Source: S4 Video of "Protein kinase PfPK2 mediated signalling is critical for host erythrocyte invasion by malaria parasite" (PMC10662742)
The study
The authors made a P. falciparum line (PfPK2-loxP) in which rapamycin (RAP) triggers Cre-mediated excision of the PfPK2 gene, and test what this kinase does in the blood-stage parasite. DMSO-treated parasites of the same line are the control.

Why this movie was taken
It is one of three movies of RAP-treated parasites, alongside one DMSO control movie. Parasites were treated at the ring stage and grown to schizonts, held with the PfPK-G inhibitor ML10 together with fresh human erythrocytes, then washed free of ML10 and filmed at 37°C on concanavalin A-coated glass, so that merozoites released from schizonts could meet erythrocytes. Single greyscale panel; no fluorescent marker is shown. Images were typically taken every 2 s; the printed clock runs from 0 to about 10 min (301 frames). A scale bar is drawn but its length is not stated.

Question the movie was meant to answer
When PfPK2 has been removed, how do merozoites and erythrocytes behave when they meet, and how does each change over time?

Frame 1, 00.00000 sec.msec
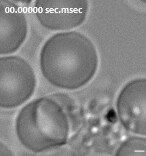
Egress has just finished here: a schizont has ruptured, leaving its compact, dark haemozoin crystal among a loose cluster of small refractile and dark bodies, which are probably merozoites and membrane remnants. Washing out ML10 restored PfPK-G activity, which triggers egress. PfPK2 loss therefore did not prevent release from this cell, assuming excision worked in it.

Fresh erythrocytes surround the cluster, and each free merozoite has only minutes to enter one. In wild-type parasites, a merozoite attaches, deforms the erythrocyte, reorients its apical end, and secretes micronemes and rhoptries. An AMA1–RON tight junction then forms, and the actomyosin motor drives entry within tens of seconds. The host cell later turns spiky (echinocytosis) and usually recovers. The experiment asks which of these steps fails without PfPK2.

Most erythrocytes are still smooth, round and unspiked, so they serve as a baseline. The exception is the cell bordering the cluster, whose membrane is folded into a deep, angular pocket on the side facing the parasites. This probably reflects strong merozoite-driven deformation already under way, though a pre-existing fold or the force of rupture could look the same. Small bodies also lie against or over the erythrocyte on the opposite side, but no internalised merozoite can be identified.

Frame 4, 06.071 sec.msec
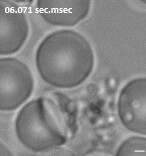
The erythrocyte beside the ruptured schizont is being reshaped within seconds. Its broad pocket narrows into a steep crease, and a thin, darkly streaked flap becomes distinct on the parasite side, ending with small rounded bodies pressed along its edge. This movement makes a purely pre-existing fold less likely. It fits merozoites pulling on the host membrane, which in wild-type parasites follows engagement of EBA and Rh ligands with their receptors. Membrane recoil after egress remains possible, and the flap could include remnants of the old host cell.

Other merozoite-sized bodies spread out and shift places while the haemozoin moves away from the erythrocyte opposite, consistent with Brownian tumbling of a loosened cluster. Two bodies stay over that erythrocyte but change position, so they are probably loosely attached on its surface, and its outline stays smooth. Contact, and probably deformation, therefore seem possible without PfPK2; no entry or echinocytosis is visible yet.

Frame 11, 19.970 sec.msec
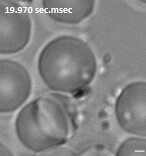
Released merozoites are now dispersing and sampling several erythrocytes. Small refractile bodies reach the previously untouched central erythrocyte by about 10 s, and by 20 s two lie over it and others sit at or near its rim. They change position every few seconds while the membrane stays round, which suggests weak, reversible contact rather than a fixed tight junction. Brownian motion and flow could account for these movements, though slow gliding can't be excluded. One body persists over the erythrocyte across the cluster, again without obvious deformation.

The haemozoin, which cannot move itself, drifts into the gap beside the central cell, probably within the residual body.

The folded erythrocyte partly opens between 6 and 10 s: its flap spreads into a smooth arc, then changes little, with bodies still along its edge. This weakens my earlier reading of merozoite pulling; elastic recoil of a cell folded before or during egress fits at least as well. No entry or echinocytosis is visible, but 20 s is too early to call invasion blocked.

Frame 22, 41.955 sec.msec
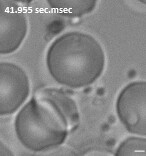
Merozoites now engage the erythrocyte across the cluster more firmly than the central one. Bodies dent its upper rim at 22 s and again at about 26-30 s, and the membrane smooths within seconds, as expected of brief merozoite probing. From about 28-30 s a pale, rounded, merozoite-sized body sits just inside its lower margin and keeps that place to 42 s, while the edge beside it flattens. A fixed position amid tumbling neighbours suggests attachment, but focus cannot tell whether it lies on, pushed into or inside the cell.

The haemozoin-bearing residual body and several refractile bodies cross the central erythrocyte without stably engaging it. The haemozoin reaches its middle by about 28 s and clears its far rim by 38 s, leaving the cell round. Because inert haemozoin makes the same crossing, flow or drift above the cell explains most of these movements better than gliding.

Other merozoite-sized bodies collect in the gap between the central and folded erythrocytes, held by adhesion, settling or narrow space. The folded cell partly opens by 34 s and creases again by 38-42 s, so its membrane is still unstable. No clear entry or echinocytosis is visible.

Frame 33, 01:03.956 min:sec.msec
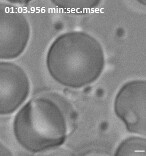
The erythrocyte across the cluster is now strongly deformed where the merozoite-sized body holds its place at the margin. A deep crease runs inward from that body at about 48 s and is gone by about 52-54 s, and the edge beside it then bends into a distinct notch by 58-64 s. A crease radiating from a fixed body is hard to explain by chance contact, although a free body also touched this edge at about 50-56 s. This is the best candidate so far for merozoite-driven deformation, and possibly for attempted entry, without PfPK2. Passage of the body through the membrane is not resolved.

Contact with the central erythrocyte is briefer: one body makes a small dimple at its rim at about 52 s, which is gone by 60 s, and another crosses its face at about 56-60 s. A faint spot in the upper part of this cell by 64 s could be a bound merozoite or membrane relief. Two bodies beneath that cell stay put, but so does one touching no erythrocyte, so adhesion to the concanavalin A-coated glass may hold them.

The folded erythrocyte relaxes quickly by 46 s into a rounder, cupped form. Its "flap" now looks like a separate pale disc, probably the emptied host-cell ghost, which corrects my earlier reading of it as folded membrane. No echinocytosis is visible.

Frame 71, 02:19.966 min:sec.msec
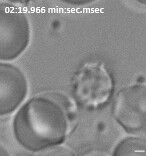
Two erythrocytes exposed to merozoites now undergo echinocytosis, so PfPK2 loss does not stop this host response, provided excision worked. The notched cell crenates first: its edge roughens close to the embedded body at about 1:10-1:12, and spicules cover it by about 1:26. The central cell becomes angular by 1:22-1:24 and spiculated by 1:30, then shrinks and moves toward its neighbour. The notched cell loses its spicules by about 1:54 but stays cupped and angular.

The central cell's crenation follows a clear contact. A merozoite-sized body dents its rim at about 1:08, crosses its face, and indents the opposite part of the rim until about 1:20, seconds before the outline turns angular. In wild-type parasites echinocytosis starts about 31-38 s after entry finishes (PMC4344246), so the dimple at about 52 s, the faint spot near where the first angles form, or the refractile pair at the lower rim from 1:16 are also candidate triggers.

Neighbours without evident contact remain smooth, and the folded cell only creases briefly again at 1:16-1:18, arguing against a general osmotic or glass effect. In other work, echinocytosis depends on RH5-basigin binding and probably rhoptry discharge, and still occurs when AMA1-RON2 binding or actin is blocked (PMC4344246). It therefore doesn't prove entry, and spicules obscure any internalised parasite.

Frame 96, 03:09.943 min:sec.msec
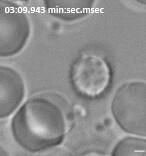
The two erythrocytes that crenated now diverge. The notched cell completes most of its recovery: it loses its angular edge and cupped relief and becomes round by about 2:34-2:44, so its membrane skeleton and volume control were not lastingly damaged. A pale rounded area remains inside its lower margin, about where the body sat before crenation, and a short stretch of its upper margin stays uneven. The area could be an internalised parasite spreading out, a bound merozoite or residual membrane relief, so recovery cannot be read as a response without entry; part of the cell is also out of view.

The central cell stays contracted. Its coarse projections become shorter and finer from about 3:02, making it more nearly a sphero-echinocyte, probably because calcium, ion loss and membrane imbalance persist. Between 3:02 and 3:10 it shifts away from the ghost, leaving the nearby refractile pair behind, so that pair was not firmly anchored to it. Whether the pair includes an earlier candidate trigger is unclear.

A merozoite-sized body passes between these erythrocytes at about 2:28 without visibly deforming either; another body reaches the one on the glass. Passage into a cell is not resolved.

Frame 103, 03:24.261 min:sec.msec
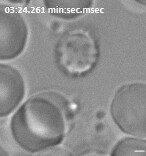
The central erythrocyte remains an echinocyte with no sign of recovery, about a minute and a half after the notched cell lost its spicules. It drifts steadily away from the ghost, probably because its rounded body has little contact with the glass and moves with the fluid. Distinct knobs stand out around its rim and over its face by 3:20-3:24, so I overstated its progression toward a sphero-echinocyte; tilt or focus could explain the finer projections. No attached merozoite clearly travels with it, which fits a sustained response after contact ended, although spicules could still hide one inside.

The refractile pair stays at the ghost's margin, turning and merging into one bright point, as expected of tethered bodies or debris tumbling there. Near the opposite erythrocyte, one merozoite-sized body approaches the rim at about 3:12, then moves back beside its stationary partner by 3:24 without notching the membrane. Brownian motion is sufficient to explain this, and no new entry is visible.

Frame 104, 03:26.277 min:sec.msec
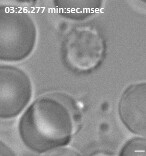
The host cells hold their states over these 2 s. Intact erythrocytes, the folded cell and its ghost all shift together by nearly the same distance, which is stage or field movement rather than cell motility. Relative to them, the echinocyte moves a little farther from the ghost and toward the neighbour above, with no merozoite visibly travelling with it. Its knobs change pattern and its lower rim looks smoother, but over one interval rolling or focus explains this as well as early recovery.

Near the recovered, still smooth erythrocyte, the two merozoite-sized bodies separate clearly. One moves toward the ruptured schizont's upper side, while its partner also lags behind the shared field movement. This corrects my view of that partner as firmly held by the glass: it is probably loosely tethered or free. Neither body deforms the host cell, so Brownian motion or flow is sufficient, and no entry is visible.

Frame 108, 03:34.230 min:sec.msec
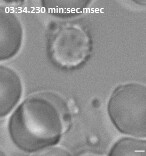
A free merozoite-sized body now touches the recovered erythrocyte without holding it. It crosses to the rim by about 3:30, is clear of it by 3:32, and the membrane shows neither a new notch nor new spicules. This brief collision, lasting no more than about 4 s, needs only Brownian motion or flow. In wild-type parasites productive contact persists and indents the host, but one failed touch, minutes after egress when merozoites are losing infectivity, cannot be assigned to PfPK2 loss.

The second body drifts away toward the cells below and turns from dark to bright, as expected if it changes height. This supports it being free.

The echinocyte remains knobbed, about 100 s after its neighbour lost its spicules. It looks rounder, and by 3:34 it has shifted closer to a small dark body beside it. That body keeps its place relative to the ghost, so the echinocyte probably drifts toward it rather than being pulled. The refractile pair keeps tumbling at the ghost's edge. No entry is visible.

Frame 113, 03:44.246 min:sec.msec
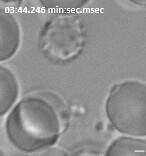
The echinocyte still shows no recovery: knobs persist around its rim and across its face, consistent with a sustained membrane or ionic disturbance. It drifts further from the ghost toward the erythrocyte above, and its knob pattern changes, probably as it rolls. The small dark body beside it merges with its rim by about 3:38 and appears as an elongated streak by 3:42. Unlike before, the dark feature now shifts sideways with the cell, so adhesion is possible, but an overlapping rim or spicules could produce the same streak.

One free body nears the recovered erythrocyte at 3:38-3:40, then moves away. The second returns toward focus and reaches that cell's lower rim by 3:44, without indenting it. Brownian motion or flow suffices for both.

The uneven stretch of the recovered cell's upper margin is now a small bump, and a faint small feature shows within its lower part at 3:38, near where the persistent body sat before crenation. A residual fold, bleb, attached merozoite or internal parasite could explain either; no passage into the cell is resolved.

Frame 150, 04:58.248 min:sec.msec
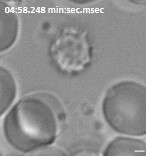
The echinocyte remains strongly crenated and contracted more than three minutes after its spicules appeared, so its membrane and ionic balance have probably not been restored. Its rim looks smooth at 4:08, but knobs are back by 4:20 and project sharply afterwards, so rolling or focus explains that smoothness better than recovery. Between 4:20 and 4:24 the cell swings down beside the ghost by more than half an erythrocyte diameter, then returns from about 4:42, which suggests it is loosely held and carried by flow. The small dark body stays behind when the cell leaves, correcting my suggestion that it might be adhering.

The recovered erythrocyte's marginal bump flattens, but two small features stay fixed within its outline. The lower one shows as a bright spot at about 4:18-4:28 and then as a faint ring about a fifth of the cell's diameter, lying close to where the merozoite-sized body was held before crenation. An internalised parasite explains this position and form well; a merozoite bound outside or membrane relief remains possible.

The refractile pair touches the echinocyte's lower edge at about 4:24-4:42 without staying attached, then drifts off the ghost. One free body is lost from view after about 4:28; the other keeps nearly the same place, so it is probably glass-tethered.

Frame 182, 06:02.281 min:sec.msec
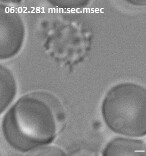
The echinocyte still hasn't recovered about 4.5 minutes after its spicules appeared, although its form changes. Compact and knobbed until about 5:40, by 5:52 it has a broader outline and separate, slender spicules, and it keeps these at 6:02. It may be flattening slightly from a more spherical state, but its bright rim fades at the same time, so rolling or a different focal height could explain the change. It moves up against the small dark body beside it, which holds its position as if glass-tethered, so this contact comes from the drifting host cell.

The refractile pair passes near the recovered erythrocyte at about 5:08, comes up to its rim at about 5:26, tumbles below the echinocyte by 5:32, and is out of view by 5:52, engaging neither cell.

The recovered erythrocyte stays round, and its faint lower ring keeps the same size and place on the cell. Such stability suits an internalised or surface-bound parasite better than a passing body, though membrane relief could look the same and entry itself was not resolved.

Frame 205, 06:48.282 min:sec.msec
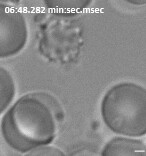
The echinocyte remains crenated more than five minutes after its spicules appeared, so recovery is still not evident. Knobs persist around its rim, but the slender projections become less distinct and its outline does not keep broadening. This weakens my suggestion that it was flattening back from a more spherical state; rolling or focus explains that change better.

The cell drifts farther across the small dark body, which stays at its upper rim from about 6:10. The host cell moves several times farther than this body, so the contact probably reflects a drifting echinocyte meeting a glass-tethered body, though weak adhesion is possible. A second merozoite-sized body or fragment enters the gap above by 6:40 and lies close to the cell by 6:48, too late to have triggered its crenation.

The recovered erythrocyte stays smooth. Its faint rounded outline keeps its place, which suits a surface-bound or internal parasite, or fixed membrane relief. No entry is visible.

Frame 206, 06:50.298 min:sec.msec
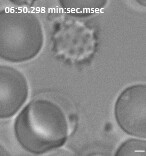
The host cells and parasite bodies hold their states over these 2 s. Intact erythrocytes, the folded cell, its ghost and the isolated merozoite-sized bodies move together by nearly the same distance, so this is stage or field movement. The echinocyte and the dark body at its upper rim also keep almost the same spacing, which doesn't distinguish adhesion from chance contact.

The focal height changes too. The echinocyte's spicules now appear as separate dark spots spread across its face, probably seen end-on, confirming that crenation covers the cell and recovery hasn't begun. The recovered erythrocyte's lower rounded outline fades, while a small bright feature near its upper margin sharpens. Both changes come with the refocus, so they don't count for or against a parasite there, but they suggest that the two features lie at different heights. The ghost's rim sharpens beside its attached body, again probably through focus.

A rough-edged cell at the field margin comes further into view. If it is crenated, the response may extend beyond the two cells followed here, but too little is visible to tell.

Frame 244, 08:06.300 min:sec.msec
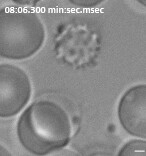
The echinocyte remains contracted and spiked about 6.5 minutes after crenating, so its membrane and ionic disturbance persists. Its spicules keep much the same arrangement until 7:16, then change at 7:28-7:40 as the cell shifts, which suggests rolling rather than recovery. In other work, erythrocytes stay crenated for about 5-10 minutes after successful invasion, whereas with AMA1-RON2 binding blocked they often fail to recover even by 30 minutes (PMC4344246). Duration alone therefore doesn't reveal the outcome here yet.

The dark body stays close to the echinocyte's rim, overlapping it or lying just beside it as the cell shifts. Relative to the surrounding cells the body barely moves, which strengthens the case for glass tethering over firm adhesion. The host rim now runs straight beside it; weak contact or a row of spicules could explain this.

The recovered erythrocyte stays smooth. Its small upper feature keeps its place on the cell, and the faint lower one shows again in the same spot. Either fits a bound or internal parasite, or fixed membrane relief.

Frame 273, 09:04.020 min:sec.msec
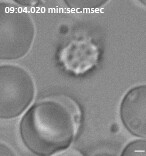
The crenated erythrocyte swings away from the dark body at its rim, exposing a clear gap from about 9:00. That body, like the isolated one beside the recovered erythrocyte, moves only with the shared field shift, so glass tethering now explains their long contact much better than merozoite adhesion. On the cell's opposite side, a small dark knob appears on a thin stalk that looks longer at 8:26, when the cell shifts away. It could be a membrane tether holding the cell loosely to the glass, a long spicule or an attached fragment.

Spicules still cover the echinocyte about 7.5 minutes after onset. Its smaller, brighter outline at 9:04 coincides with a focus change, so it doesn't show further contraction.

The same refocus shows the recovered erythrocyte's lower feature as a distinct ring with structure inside, about a fifth of the cell's diameter, with the smaller upper feature sharp as well. The ring still lies where the merozoite-sized body was held before crenation. This is the clearest evidence yet for a retained parasite, probably internal, although the image cannot separate the inside of the cell from its surface.

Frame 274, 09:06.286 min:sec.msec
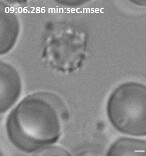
The host cells hold their states over these 2 s. The erythrocytes, ghost and glass-tethered bodies share one field shift, and the focal height changes too. The echinocyte's spicules now stand out around its rim as well as across its face, and its outline looks broader, which supports focus, not contraction, as the reason it looked small and bright at 9:04. A narrow gap to the dark body remains, with little change in their spacing, and the body still follows the field, as expected of tethering to the glass.

The recovered erythrocyte shows a paler centre, consistent with the biconcave dimple of an intact cell. Its lower ring now appears as a compact, dark-centred feature while the upper one fades, the reverse of 6:50. The two features therefore probably lie at different heights; either could be a bound or internal parasite, or membrane relief.

The folded cell stays cupped over the ghost. No passage into a cell is visible.

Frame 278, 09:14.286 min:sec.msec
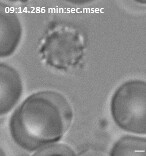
The crenated erythrocyte swings back against the dark body at its rim but still shows no recovery, almost eight minutes after spiking. It barely moves relative to its neighbours until 9:10, then shifts by 9:12 and a little more by 9:14. The dark body stays close to the shared field movement, so the host cell again meets a glass-tethered body; weak binding remains possible. As the cell shifts, a small knob on its opposite side lags behind and stands out from the rim. This favours a membrane tether or fragment held by the glass over a rigid spicule, though no stalk is resolved.

Spicules become concentrated around the rim while the face looks smoother. Rolling or focus probably explains this, since the ghost's edge sharpens too.

The recovered erythrocyte stays smooth with a pale centre. Its lower feature still resembles a faint ring and holds its place as focus changes, which suits a retained parasite; membrane relief could mimic the outline, so internalisation is not established.

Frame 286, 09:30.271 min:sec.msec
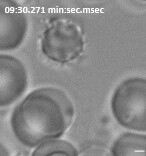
The echinocyte remains contracted and crenated about eight minutes after onset. By 9:30 its lower rim becomes a nearly continuous line while broad relief appears across its face. Alongside softer edges on other cells, this fits refocusing or rolling better than recovery; spicules also persist along its upper rim. The cell shifts modestly toward the tethered dark body, which mostly follows the shared field movement, so the host cell again does the moving. Small bright specks appear beside that body at 9:30 and could be spicules or debris newly in focus.

The folded erythrocyte changes appearance after long stability: the bright crescent of its cup broadens into a rounder pale centre, and a biconcave erythrocyte slides against its lower edge. It may be relaxing, but the same focus drift darkens every cell, so the change in shape is uncertain. The smooth erythrocytes on the echinocyte's other side also drift slightly beyond the field shift, so passive movement isn't specific to merozoite contact.

The recovered erythrocyte remains smooth. Its lower ring blurs into a grainy spot as focus changes, which says nothing about whether it is a parasite.

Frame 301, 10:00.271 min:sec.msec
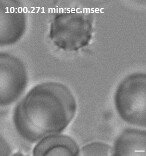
The crenated erythrocyte ends the recording contracted and covered in spicules, about 8.5 minutes after onset, so it never restored its normal shape. Its lower rim, nearly continuous at 9:30, shows spicules again by 9:36, which confirms that the earlier smoothness was focus or rolling. The cell swings away from the ghost until about 9:44, then drifts partly back. The small knob on its lower side stays behind, so it is a glass-held fragment or the end of an unresolved membrane tether, not a rigid spicule. The dark body at the opposite rim can no longer be distinguished.

The recovered erythrocyte stays smooth. Its lower feature is blurred but remains in place, joined to the pale centre by a light streak.

Overall, egress, contact, deformation and echinocytosis occurred. The two exposed cells probably met different fates. The recovered cell's persistent body, brief crease, short crenation and later ring fit possible entry. The other cell's lasting crenation fits a merozoite that triggered the host but was blocked or left, as with AMA1-RON2 inhibition in other work (PMC4344246). Neither outcome is proven, and one cell group cannot assign them to PfPK2 loss.

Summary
After egress, *P. falciparum* merozoites must attach to an erythrocyte, deform it, reorient, secrete rhoptry contents, form a junction and enter. Egress had just finished at 0:00, with haemozoin and probable merozoites loose among smooth erythrocytes. By 0:20 the bodies had spread, mostly by drift or Brownian motion, since inert haemozoin moved the same way.

The erythrocyte across the cluster was dented at its rim by 0:22-0:30 and then held one merozoite-sized body at its margin from about 0:30. A deep crease ran from that body at 0:48, a notch followed by 1:04, and spiculation began close to it at about 1:12. The central erythrocyte was touched at 0:52, crossed by another body from 1:08 to 1:20, and became angular at 1:22-1:24. Neighbours without evident contact stayed smooth, so local merozoite signalling is more likely than an osmotic change.

The notched cell lost its spicules by about 1:54 and was round by 2:34-2:44, but it kept a small lower feature, ring-like from about 4:40 to 9:14, near where the body had been held. The central cell stayed contracted and spiked to 10:00, probably because its ion and membrane balance was not restored. Later contacts were brief, or involved host cells drifting against bodies apparently tethered to the glass.

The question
The movie answers partly. Merozoites presumed to lack PfPK2 contact erythrocytes and deform at least one (0:22-1:04). Exposed erythrocytes echinocytose (1:12-1:30; fully developed at 2:19). The responses then diverge: one cell recovers (round by 2:44), while the other remains crenated (3:44, 8:06, 10:00). Free bodies touch the recovered cell briefly without indenting it (3:30-3:44).

Passage of a merozoite through the membrane is never resolved, but entry into the recovered cell cannot be ruled out. In the DMSO control movie, an invaded cell follows a similar course: a body held at a crease, crenation from about 1:06, recovery by about 2:24, and a small persistent internal feature later. The lasting crenation of the central cell fits a block after initial host engagement: in other work erythrocytes recover in 5-10 minutes after invasion but often fail to recover for 30 minutes when AMA1-RON2 binding is blocked (PMC4344246). The movie doesn't show whether reorientation, rhoptry secretion, junction formation or motor function fails. Excision in this schizont is unverified, and one cell group cannot give an invasion rate.

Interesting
1. Two erythrocytes began to crenate within about 12 s of each other, but one lost its spicules in roughly 40 s and the other never recovered. Entry and resealing in one cell but only rhoptry discharge onto the other could explain this, as could calcium load or number of contacts. I am confident of the divergence but not its cause. Calcium-loaded erythrocytes and a rhoptry marker, scored across many events with DMSO controls, would test this.

2. The recovered erythrocyte carries a ring-like feature about a fifth of its diameter (clearest at 9:04), at nearly the same place on the cell as the body held there at 0:30-1:24. A retained parasite is likely; whether it is internal is uncertain, and a bound merozoite or membrane relief remain possible. If it entered, PfPK2 loss lowers invasion without abolishing it, or this parasite escaped excision. DNA and membrane dyes with z-stacks, then following the cell for hours, would decide.

3. A pale disc, probably the emptied host ghost, persists against the folded erythrocyte with a small body at its edge (2:19-10:00). Merozoites may be trapped on discarded membrane, lowering the number available to invade. The ghost's identity is probable; trapping is a guess. Labelling host membrane and merozoites, and counting retained bodies in RAP and DMSO cultures, would test it.

